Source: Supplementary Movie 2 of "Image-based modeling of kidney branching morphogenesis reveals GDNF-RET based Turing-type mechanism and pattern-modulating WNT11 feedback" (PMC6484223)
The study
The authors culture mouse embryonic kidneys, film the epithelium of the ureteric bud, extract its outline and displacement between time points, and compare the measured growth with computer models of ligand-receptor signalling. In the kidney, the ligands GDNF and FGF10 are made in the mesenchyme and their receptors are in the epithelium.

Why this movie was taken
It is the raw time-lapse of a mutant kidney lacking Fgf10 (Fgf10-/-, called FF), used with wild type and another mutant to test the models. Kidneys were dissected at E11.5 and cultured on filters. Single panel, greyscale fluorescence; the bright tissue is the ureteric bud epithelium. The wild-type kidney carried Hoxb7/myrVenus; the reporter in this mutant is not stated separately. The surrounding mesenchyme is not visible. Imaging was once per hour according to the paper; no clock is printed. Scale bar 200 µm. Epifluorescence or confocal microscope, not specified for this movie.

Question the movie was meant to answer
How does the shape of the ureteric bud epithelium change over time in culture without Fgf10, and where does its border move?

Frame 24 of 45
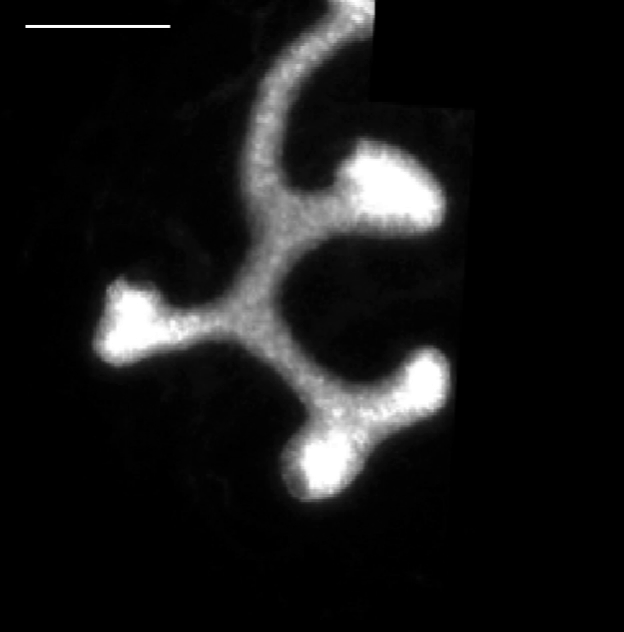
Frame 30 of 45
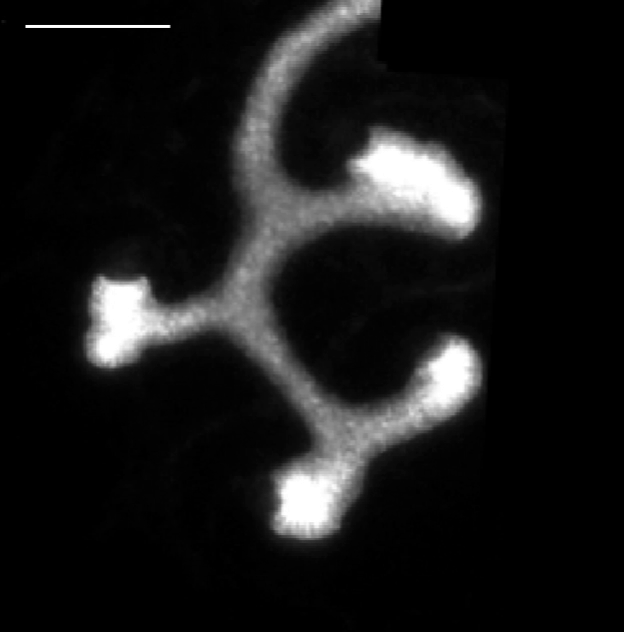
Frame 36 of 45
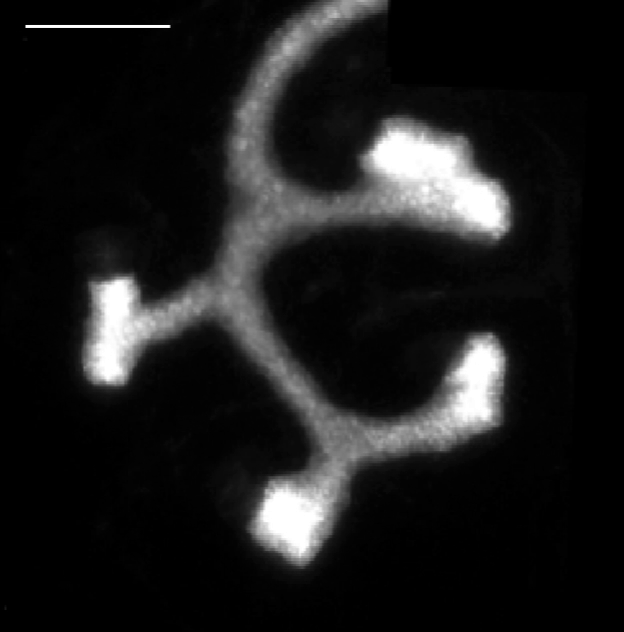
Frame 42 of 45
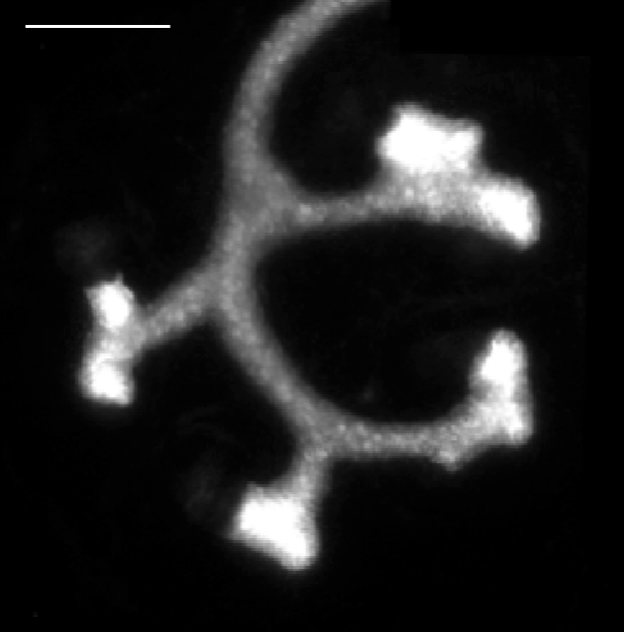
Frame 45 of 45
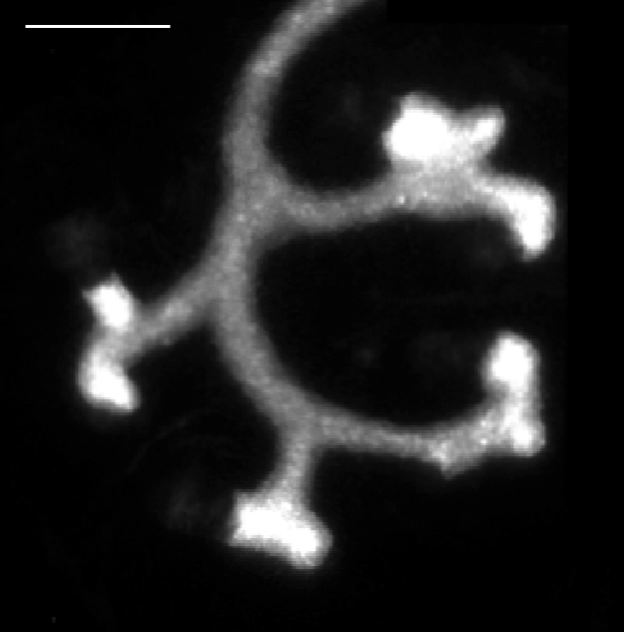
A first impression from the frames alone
Faint rounded bodies sit against individual tips, and the tip borders look flat or hollow where they face them. Seen: a very dim, roughly round patch, about the size of an ampulla, lies against the stalk-facing end of the lateral T. It is clearest in frames 34-45 and keeps pace with the tip as the tip moves. A similar patch accompanies the younger distal ampulla, and weaker ones may lie in the older distal bend and near the outer proximal tip late on. The adjoining epithelial face is straight or concave and ends in sharp corners. Known: condensing nephron progenitors form aggregates and renal vesicles beside ureteric tips in culture. Inference: these could be early nephrons visible by autofluorescence or scattered light, and the square corners may partly reflect epithelium moulding around them. A ureteric lobe growing out of focus would also fit, and would mean the tip count is too low. The notes treat the mesenchyme as invisible and the corners as purely epithelial.

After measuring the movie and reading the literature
Probable early nephrons visible beside kidney bud tips
In a movie of one mouse kidney lacking Fgf10, very dim round bodies, probably the first nephrons, appear beside all four groups of branch tips after about a day in culture, but a control measurement gives no sign that they shape the tips.

The movie follows the bright ureteric bud of one Fgf10-/- kidney. With contrast stretched, dim, round, textured bodies appear beside the tips from about frame 26. By frame 43, 4 of 4 terminal tip groups have at least one: four discrete bodies, plus a diffuse patch by the proximal tip. They are not simply glare. Against pixels equally far from the epithelium they are 6-14 grey levels brighter, and they grow from about 22-36 um to about 80 um. Early stroma reaches 5-9 levels in the same regions, so brightness alone would not separate them; growth, persistence and compactness do. The two that were tracked moved 63 and 79 um, so they belong to the tissue, but the lateral one slides along its tip instead of strictly keeping pace.

The likeliest identity is early nephrons. Place, size, start about a day after E11.5 dissection, and a late dim neck in two of them fit. This is inference: no marker, z-stack or bright-field image is available, and even the reporter of this mutant is not stated. An out-of-focus ureteric lobe is less likely, since the measured body gives about 3% of the displayed light of its neighbour from over 40% of its area, but its soft edge and the unknown microscope leave that rival open.

The second half of the finding, that tips are flat or hollow because bodies press on them, did not survive a control. Only 2 of 13, 1 of 6, 1 of 9 and 4 of 12 flat or concave stretches in four frames lay near a body, and tip border near bodies was no flatter than elsewhere. The outer face of the lateral T, with no body, flattened at the same time and at least as much as the face toward the body, and both did so before a body was detected. Ordinary tip splitting explains this better.

Discrete bodies were seen in neither other raw movie, although those cannot give a fair negative; flat or notched tips occur in both.

The retrieved text, Fig. 4 and Supplementary Fig. 10 do not mention or plot the bodies; a referee noted only that cap organisation was left out. Nephrons forming beside branching tips in explants have been filmed (PMC6115188), and their near-darkness in this reporter is published (PMC2797609). What remains is modest: probable nephron onset, visible in the fluorescence channel of an Fgf10-/- kidney that was analysed as epithelium alone.

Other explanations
1. Out-of-focus ureteric lobe, about 10%. Against: in the one body measured, displayed summed light is about 3% of the neighbouring T with over 40% of its area (f39, f43), unlike widefield defocus, which conserves summed light; the tip is saturated, so 3% is an upper value. For: its edge is broader than the tip edge, and a confocal section could dim a lobe; the microscope is not stated.
2. Mesenchymal thickening that never becomes a vesicle, about 12%. For: excess is close to early stroma levels and the inner proximal patch is diffuse. Against: round growth and late necks.
3. Dead cells or debris, about 3%. Against: a body in every tip group, with similar growth.
4. Glare, compression or filter mark, under 3%. Against: equal-distance control and motion.
5. Ureteric cells leaving the tip and losing reporter, about 2%. For: a dim shoulder where the younger body later appears, also explained by overlap.
For flat faces: ordinary tip splitting or the approach of a T-shaped bifurcation, about 85%; it explains flat faces with no body.

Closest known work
PMC6115188 (opened), nearest: Hoxb7-GFP explants filmed with bright field; renal vesicles followed into connected nephrons while their tips bifurcate. Same: nephrons form beside branching tips in culture. Differs: seen in bright field, not Fgf10-/-.
PMC2797609 (opened by keyword): Fgf10-/- kidneys branch less; nephron junctions show as holes in myrVenus epithelium of fixed E15.5 kidneys because connecting tubule has little or no reporter. Same: nephrons are nearly dark in this reporter. Differs: no time-lapse of nephrons in Fgf10-/-.
PMC4760680, PMC12699178: search hits, not opened.
Left as new: only that probable nephron onset can be read in the fluorescence channel of an Fgf10-/- time-lapse analysed as epithelium alone. Seven searches; absence in print is not established.

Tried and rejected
Moulding of tips by bodies: counts in checks go against it; my earlier curvature trend and nearly still face described one face with no control and uncorrected drift. Bulge at the point nearest each body ranked 29th to 95th percentile of other tip border, with no shift to flat; its nearest point can fall on a corner or, for outer proximal at f37-39, on a distant lobe (gap 118-119 um), so those values are weak. Strict co-movement with tip. Glare, filter mark. Rise of model error as evidence. Counting bodies in the wild type: stromal haze too strong. Edge sharpness as proof of focus: failed, body edge is broader.

